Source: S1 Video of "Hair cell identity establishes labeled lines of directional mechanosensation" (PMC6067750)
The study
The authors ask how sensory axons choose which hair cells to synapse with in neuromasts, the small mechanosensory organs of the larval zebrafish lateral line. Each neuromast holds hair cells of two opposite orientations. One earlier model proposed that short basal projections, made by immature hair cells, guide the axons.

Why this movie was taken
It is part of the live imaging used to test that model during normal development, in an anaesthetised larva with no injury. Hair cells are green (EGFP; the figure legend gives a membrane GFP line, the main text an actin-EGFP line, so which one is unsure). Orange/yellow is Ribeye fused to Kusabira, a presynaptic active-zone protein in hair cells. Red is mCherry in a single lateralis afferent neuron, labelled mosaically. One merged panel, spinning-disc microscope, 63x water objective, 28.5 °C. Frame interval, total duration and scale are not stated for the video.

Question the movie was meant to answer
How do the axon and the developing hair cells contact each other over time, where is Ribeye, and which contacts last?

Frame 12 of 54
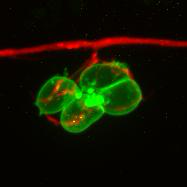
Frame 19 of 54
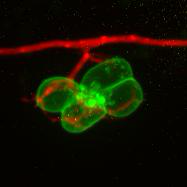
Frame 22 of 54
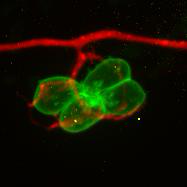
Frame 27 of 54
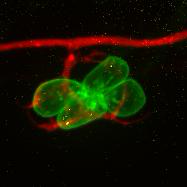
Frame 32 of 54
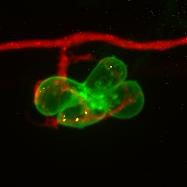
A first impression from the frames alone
The axon slides past the hair cells with its slack, so the stem's shift is not simple pulling on a nerve fixed to the right. Seen: relative to the steady rosette, the branch point and stem shift left by roughly half the rosette's width or more. If the nerve were anchored to the right, that segment should tighten. Instead it becomes wavy, while the left segment stays nearly straight. The hump keeps a similar distance from the branch point and moves left with it, and further undulations appear to its right late on. Inference: nerve length is being carried leftward or added, with compression on one side. Candidates are shear between skin and the deeper nerve, shortening or bending of the trunk in the mount, or axon elongation. This could change which hair cells neurites can reach, independently of molecular choice.

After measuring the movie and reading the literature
Nerve and nearby tissue slide past the neuromast
In one larva, the nerve branch point slides about 70 pixels past a nearly still cluster of hair cells, faint tissue around it slides further, and the nerve to one side becomes wavy; why this happens, growth or mounting, is not known.

What cannot be tested comes first. The movie is one projection of one larva, with no depth, time scale, cut stem or unmounted control. Force on the stem, and the cause of the motion, are inferred.

A neuromast sits in the skin, while its nerve runs deeper (S3; PMC12848573); a short stem joins them. Does the nerve slide past the hair cells, and why does its right part become wavy?

The sliding is real here. The hair-cell cluster stays almost still (0 px in 8 of 8 intervals from frame 21), while the branch point moves about 70 px left, 0.6 cluster widths. The nerve right of it goes from nearly straight (tortuosity 1.003) to wavy (up to 1.046), unevenly: a bend at frame 22 vanished by 25. The left part straightens.

The first reader lacked a tissue reference. Dim green structures above the nerve supply one. They move left faster than the branch in 3 of 4 tracks; the fourth matches it. By strip correlation they are faster in 9 of 11 intervals, 116 px against 70 in all. A second method agrees, with neuromast and stem controls as expected. So the branch lags behind the tissue. Landmarks on its left recede and one on its right closes in, as expected if the stem to the neuromast holds it back. The stem's top leads its lower part, slightly and unevenly.

So a nerve fixed on the right is not supported, but a pull through the stem remains likely, with the neuromast as the brake.

Several measurements count against the full mechanism. Visible slack is 4-7 px where 26 px was expected. The hump moves at branch speed without shortening much. Texture on the right nerve showed faster motion in only 1 of 4 windows; on the left it moved at about branch speed in 3 of 4, which suggests sliding within tissue rather than stretching. Tilting of the larva may explain part, mainly late, when hair-cell apices shift 15 px; before frame 34 they did not.

In S2, 1 of 1 other time-lapse, a regenerating axon moves about 50 px past a still neuromast, without landmarks.

The paper's Fig 2F-G shows the bend unmarked, and I found no mention in the text read. A still of another larva, Fig 1E, has a wavy nerve and stems rooted anterior to 3 of 3 neuromasts, so part of this may be ordinary anatomy. Slippage in agarose is documented (PMC4526548). What remains new is one measured case; any effect on synaptic choice is untested.

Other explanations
1. Larva tilts (parallax): about 25% as main cause; not excluded without z. FOR: order of shift apex, base, nerve, landmarks fits depth; apical centre moves from -0.1 (frame 34) to +15.5 px (54) relative to footprint. AGAINST: over frames 9-34 the branch moved 45 px with this offset flat (1.3 to -0.1); rosette width 109 to 109 px; tilt alone does not make one side wavy. Probably adds late.
2. Axon lengthens and buckles by itself: about 10%. FOR: apparent path grows. AGAINST: unlabelled landmarks move too, faster.
3. Neurites pull the nerve left: under 5%. FOR: neurites concentrate on left cells late. AGAINST: stem top leads; tissue moves too.
4. Drift, registration, tracking error: under 5%. FOR: prior registration could not be determined. AGAINST: relative motion survives whole-frame registration; neuromast control about 0.
5. Nerve fixed on the right and simply pulled left: not supported, 1 of 1 larva; the right side gets wavy.

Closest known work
Nearest, PMC12848573 (opened at passages): nerve medial to the epidermal basement membrane, arbors embedded in the neuromast, axons crossing a gap. Same anatomy; no sliding or nerve bending in passages read. It cites Raphael 2010 (not found).
PMC4526548 (opened at passages): embryo slippage within the agarose mount. Same kind of mount movement; no nerve.
PMC5561127 (opened at passages): zebrafish olfactory axons lengthen as cell bodies are passively displaced from anchored tips. Same idea; other organ, no slack.
PMC2726581 (opened at passages): 12-48 h agarose imaging; effect not mentioned there.
PMC6932855, PMC4547500: search results only.
Left as new: one measured case of a lateral line branch point lagging behind surrounding tissue, with one-sided waviness.

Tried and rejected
Varicosity kymograph: too noisy by eye; shuffled-frame texture test only 4 of 8 windows above shuffle, suggestive. Fixed-pattern noise to detect registration: uninformative; earlier r = 0.70 contaminated by neurites. Lower-field background: flat glow. First stem finder jumped in frames 45, 48, 50, 53, replaced. Frame 1-5 strip shift (+7, r 0.68) and left-half strip after frame 29 (r 0.47-0.72, values +11 to -16) set aside as unreliable.

